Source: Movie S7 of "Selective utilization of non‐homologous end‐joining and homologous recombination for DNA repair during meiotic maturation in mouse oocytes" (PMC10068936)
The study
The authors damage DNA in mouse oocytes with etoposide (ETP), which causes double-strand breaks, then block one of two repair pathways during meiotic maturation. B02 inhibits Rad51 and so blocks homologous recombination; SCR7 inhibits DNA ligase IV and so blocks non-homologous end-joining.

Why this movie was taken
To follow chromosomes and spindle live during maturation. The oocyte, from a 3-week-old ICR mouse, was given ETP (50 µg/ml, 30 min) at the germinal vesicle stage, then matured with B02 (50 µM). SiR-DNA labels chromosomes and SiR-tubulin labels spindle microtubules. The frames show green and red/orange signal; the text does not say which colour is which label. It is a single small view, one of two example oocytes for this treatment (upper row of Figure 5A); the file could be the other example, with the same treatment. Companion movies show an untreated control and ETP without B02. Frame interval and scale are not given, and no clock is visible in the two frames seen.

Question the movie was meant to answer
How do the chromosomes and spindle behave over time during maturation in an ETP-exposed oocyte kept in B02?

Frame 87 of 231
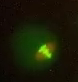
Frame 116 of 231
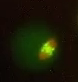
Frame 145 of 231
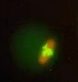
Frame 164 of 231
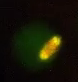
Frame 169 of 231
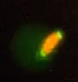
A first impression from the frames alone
Anaphase begins with both poles stable but without a narrow chromosome plate having been held. Frames: the chromosomes form a rough band by 87, loosen by 112-125, partly regroup by 132-139, are uneven again at 145-158, and are split into two sets by 164. The two tubulin caps persist throughout. Established knowledge: the spindle checkpoint monitors attachment rather than plate geometry, and in mouse oocytes a few poorly aligned chromosomes can escape it. Inference: stable poles with a rough plate point to a fault in the chromosomes (entanglement or broken arms) or in their attachments, rather than in pole formation. My earlier comparison found narrower plates in the untreated and etoposide-only companions, but there are only one or two oocytes per treatment.

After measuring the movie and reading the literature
Damaged egg starts dividing from thick chromosome plate
In two of two filmed mouse oocytes with broken DNA and a blocked repair enzyme, the spindle stayed two-poled but the chromosomes never held a thin row before being pulled apart, a wide plate that the source paper already plots for damaged oocytes.

Three things the claim needs could not be tested here: plate shape in depth, kinetochore attachment under B02, and B02 without damage in live oocytes. What follows concerns four oocytes.

The first reader saw that this oocyte, treated with etoposide and then the Rad51 inhibitor B02, entered anaphase I from a rough chromosome band although both spindle caps persisted. The pixels bear this out. The band is flattest at frames 85-87, thickens to 116, partly tightens at 130-135, thickens again at 142-147 and does not settle before two sets appear at 164. Both caps remain, nearly equal in brightness, in all 76 frames checked, though the axis turns by about 30 degrees.

A thick plate occurs in 2 of 2 B02 oocytes, and in neither the control nor the etoposide-only oocyte. Thickness over spindle length is 0.085 and 0.081 against 0.056 and 0.051, and the ordering holds in 12 of 12 analysis settings. Shrinking or blurring the controls does not reproduce it. Against this, raw pixel thickness separates the groups in only 7 of 12 settings, and the second B02 oocyte then equals the control. Normalising is justified by a bad pixel that suggests different zoom, but that check failed for the second B02 file. Slight foreshortening is possible, as metaphase length over anaphase span is a little lower in the B02 oocytes.

The cause is inferred. In fixed oocytes, after etoposide plus B02, the paper shows most chromosomes misshapen, cohesin and condensin dispersed, BubR1 below control and CENP-A reduced. Attachments were near normal after etoposide alone but were not measured with B02. Abnormal chromosomes on a sound spindle, with weak checkpoint signalling, is the best account. One result cuts against it: those structural faults are far worse with B02, yet plate width at 8 h is not.

It is not new. Figure 1E-G plots the same width-to-length ratio, raised in damaged oocytes with spindle size unchanged, and Figure 5A shows the thick plates. The nearest other paper reports B02-worsened misalignment on normal-sized MII spindles. That a few misaligned chromosomes do not hold back anaphase in mouse oocytes is established.

What remains is the live contrast between two B02 oocytes and one etoposide oocyte, which the 8-hour data do not show. Either that one oocyte is unrepresentative, or oocytes with working Rad51 tighten their plates before dividing. Plate width at anaphase onset, in three dimensions and many oocytes, with B02 alone, would decide.

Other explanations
1. A thin plate seen on a spindle tilted in depth, about 15%. For: widefield CCD, no z data, B02 spindles turn more in view, and metaphase length / anaphase span is slightly lower in B02 (0.81, 0.78 versus 0.84, 0.86), as mild foreshortening would give. Against: the shortfall is under 10%, thickness is raised when divided by anaphase span too, and caps are equally bright. Not excluded, since the anaphase spindle could share the tilt.

2. Zoom, blur or thresholding, about 10%. For: raw pixels separate in only 7 of 12 settings. Against: normalised measures 12 of 12; shrink and blur controls.

3. Attachment fault as the main cause, about 25%, overlapping with the best explanation. For: CENP-A falls with B02. Against: kMT attachment is near normal after ETP alone (Fig 3H; PMC5665484). Fig 3 tests SCR7, not B02, so this is unmeasured for B02.

4. Oocyte-to-oocyte variation, about 20%. Four oocytes in all; Fig 1G ranges overlap widely.

5. B02 effect unrelated to damage: low. Text says B02 alone had little effect on MI spindle and chromosome organisation; Fig 4F shows near-normal chromosomes with B02 alone. The Fig S2F plot could not be viewed.

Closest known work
Nearest: PMC10068936 (opened), the source; same treatment and same ratio, in fixed MI oocytes at one time point, with no extra effect of B02 over ETP. What is left as new: only a live time course of plate width to anaphase onset, in two oocytes.

PMC11754672 (passages read): ETP raises misalignment and B02 worsens it, spindle length and width unchanged; differs in being fixed MII oocytes.

PMC5665484 (passages read): DNA-damaged MI oocytes keep k-fibres and tension, arrest by checkpoint, no obvious morphometric change; states that several misaligned bivalents do not alter MI timing (citing Lane 2012, not opened). No Rad51 block.

PMC3898714 (passages read): states that a few achiasmate or misaligned chromosomes elicit only a weak checkpoint response in MI oocytes; no DNA damage.

PMC5039699 (passages read): Rad51 RNAi gives misalignment with spindle defects and MI arrest; here the spindle is bipolar and divides.

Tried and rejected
Raw pixel thickness: separates in 7 of 12 settings only; rejected as zoom probably differs. Aspect ratio as the sole test: ranges separate in 7 of 12. Mean-difference selection of distinct frames failed for dim S6 (15 found), so all frames were used in checks. Hot-pixel scale check: works for S5, S6, S7 and fails for S8. MII plate in the main movie as a thin-plate control: only roughly measured (minor axis 4.7-5.2 px versus 8.6-10.9 px in MI), with fewer chromosomes. "Stable" poles meaning fixed in orientation: rejected, the axis turns. First downsampling run crashed and was repeated.

